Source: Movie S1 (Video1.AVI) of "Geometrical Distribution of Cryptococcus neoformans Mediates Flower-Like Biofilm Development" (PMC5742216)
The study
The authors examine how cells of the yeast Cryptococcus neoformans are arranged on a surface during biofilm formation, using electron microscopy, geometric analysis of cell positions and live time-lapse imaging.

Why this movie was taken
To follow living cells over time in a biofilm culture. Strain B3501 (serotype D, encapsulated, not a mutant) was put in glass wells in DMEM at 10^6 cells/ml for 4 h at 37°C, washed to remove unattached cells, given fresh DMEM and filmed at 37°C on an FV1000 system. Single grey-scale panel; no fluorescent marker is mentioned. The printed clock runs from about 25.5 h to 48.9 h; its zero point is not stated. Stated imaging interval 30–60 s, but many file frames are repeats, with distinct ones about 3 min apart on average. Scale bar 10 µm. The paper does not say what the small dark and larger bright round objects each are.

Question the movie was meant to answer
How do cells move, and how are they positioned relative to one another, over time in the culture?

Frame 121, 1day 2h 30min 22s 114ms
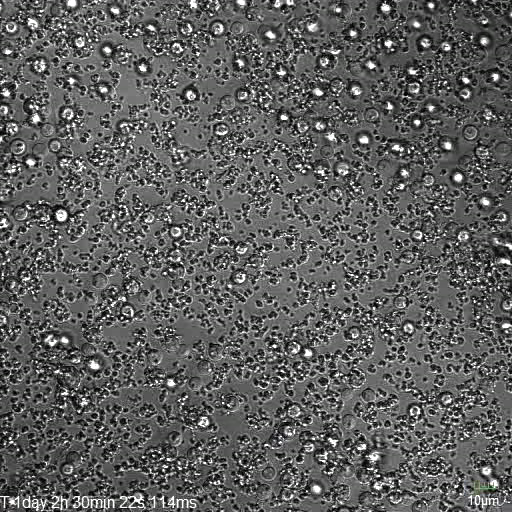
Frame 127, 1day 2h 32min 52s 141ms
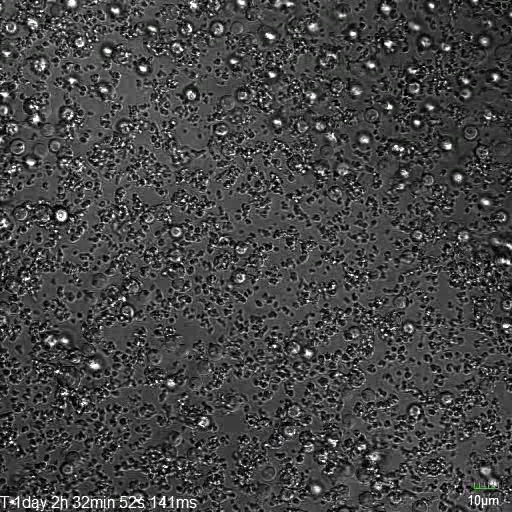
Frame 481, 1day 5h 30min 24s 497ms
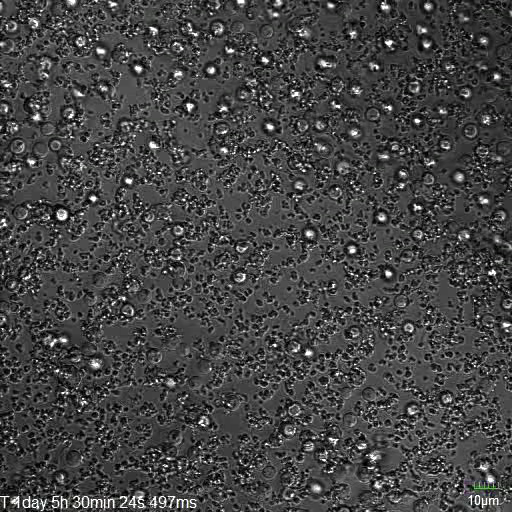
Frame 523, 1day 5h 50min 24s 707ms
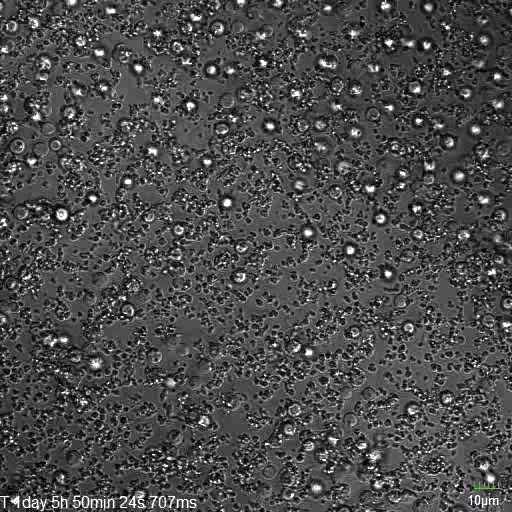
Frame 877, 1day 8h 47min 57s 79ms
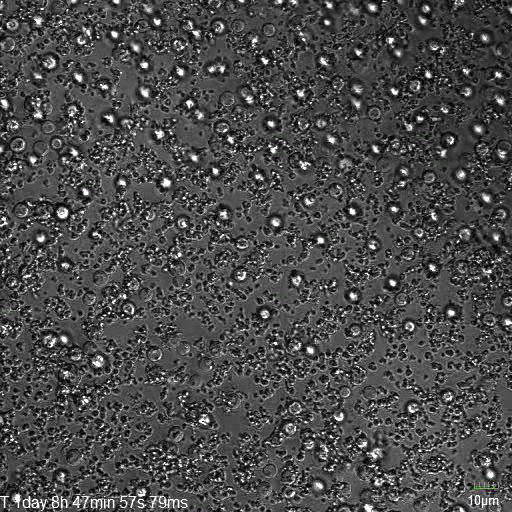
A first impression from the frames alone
Directed stop-and-go streaming of a yeast with no known motility, down its own density gradient. Seen: individual cells travel 20-60 µm in bursts, mostly on one heading, and the frontier fills from about 3 to 32 refractile cells while roughly 30 more enter than leave across the rear margin. Known: this yeast has no flagella. A weak current is the simplest reading, but the heading also points from crowded to empty ground. Inference: mutual repulsion of swollen capsules, or osmotic swelling of matrix as described in some bacterial biofilms, could add an outward pressure. Runs longer than several spacings and a mover on the same heading far from the front favour flow.

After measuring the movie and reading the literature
Drifting yeast share one heading, then mostly stop
In one movie, yeast cells that have no known way to swim creep in short bursts into emptier ground, with 104 of 104 tracked runs within a right angle of one heading, and mostly stop after about nine hours; this points away from cells pushing each other along, although what does push them was not tested, and the paper already reports the inflow and shared paths.

What pushes these cells cannot be settled from this movie: there are no beads, killed cells, second field or levelled stage. The movement itself is solid. Cryptococcus has no flagella, yet bright round yeasts creep over a carpet of small bodies into emptier ground. Between frames 121 and 1083, 104 of 104 tracks that moved more than 10 µm lie within 90° of one heading, 89 of them within 45°. They rest about half the time and run at roughly 0.6 µm/min. Crossings of six lines are 102 down and 1 up, counting a cell once per line, and the frontier band fills from about 3 to 26 bright cells. Reversing the movie reverses the heading, and random artificial movers give none.

Does the crowd drive them? Mostly not, as far as this can be tested. Where nearby bright cells would push a mover against the stream, 109 of 116 bursts still follow the stream. All four columns of the image lean the same way, with no fan. The stream falls from about 40 movers an hour to a handful between frames 961 and 1320, while the step from crowded to empty ground persists. Neighbours do matter a little: movers veer away from them sideways (r 0.13-0.20, intervals above zero), in keeping with the even spacing the authors stress. Long-range pressure from a distant patch is not excluded.

Movers are not simply floating. They scatter sideways about 0.5 µm per 2.5 minutes with 1 backward step in 1,259; simulated free cells scatter 3 µm and step back 18% of the time. I infer cells that stick and release under a weak outside push (about 60%), with a creeping polysaccharide layer next (about 25%). Several results fit an even current poorly: the fade, activity shared only among cells closer than about 40 µm, halves of the field busy at different times, and weaker order among the few late movers, with 12 of 41 steps upward.

The source paper already says, in text and Figure 6, that cells enter from the top after 24 h, follow similar trajectories and keep their distance by an unknown repulsion. Figure 10 adds only a scheme. Rolling then sticking under flow is known in Candida. What is left is measurement on one field: one heading, weak steering by neighbours, little jitter, and a fade with the crowding intact. That is a modest addition to a reported result.

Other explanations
(a) Creeping or swelling matrix that pushes or drags embedded cells one way: about 25%. For: low jitter, local co-movement, routes reused (77% of path points lie within 2.9 µm of another track versus 60%, 95% range 56-66%, for sideways-shifted tracks; a check, a weak null because crowding is uneven), fade without an exposure jump. Against: the small bodies and many in-plane cells stay put beside movers; no fan, although a distant source would look parallel in a 209 µm field. Untested: matrix was not imaged. 
(b) Mutual repulsion as the driver: about 7%. For: a real sideways deflection away from neighbours, r 0.13-0.20 with all six track-bootstrap 95% intervals above zero (lowest 0.03-0.24). Against: 109 of 116 above; mean cosine to repulsion 0.05-0.15 versus 0.79 to the stream. It probably steers and spaces cells. The test sees only bright detected neighbours, so long-range collective pressure from the crowd is tested only by the missing fan and the fade. 
(c) Drift, focus or linking artefact: under 2%. 
(d) Active motility: about 3%; no known mechanism (established knowledge), not tested. 
(e) Chemical sensing, named by the authors: about 3%, not tested.

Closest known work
Nearest: PMC5742216 (source, opened): same movie, inflow, shared trajectories and spacing, repulsion offered. Left as new: measured headings, the 109-of-116 test against repulsion as driver, low jitter, and the fade with crowding intact. Others opened in passages: PMC6707306, Candida albicans rolls on a surface under imposed flow, then halts by adhesion: same roll-and-stick idea, different yeast, deliberate flow. PMC5569112, matrix osmotic pressure swells Vibrio cholerae colonies: class of rival (a), bacteria, whole colonies. PMC13524836, Bacillus subtilis hydrogel ejects cells directionally: bacteria, genetically tested. PMC12180493, large snowflake-yeast clusters create buoyant flows by metabolism: a possible current source, much larger clusters. Search openings only: PMC4683532 and PMC12568390, passive spreading of non-motile bacteria.

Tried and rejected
First tracking pass assumed 6 file frames per time point and dropped one frame in six; redone at 5 with the same heading. Band counts from a check are kept as approximate. That pass also gave 9 steps at 45° for y>366 and 16 steps with 62% upward at frames 1441-1801: too few, but not the common heading. Radial fan: looked for, not found. Repulsion as main driver: rejected on six settings, but sideways steering by neighbours survived. Field-wide simultaneous bursts (pulsed current): not found. Fade from lost tracking: rejected, trackable steps stay near 1,850 per half hour. Fade from an exposure jump: rejected, brightness drifts 72 to 67. The earlier wording 'never backwards' is corrected to 1 of 1,259 steps, and the share given to an outside drive is lowered from 70% to 60%.

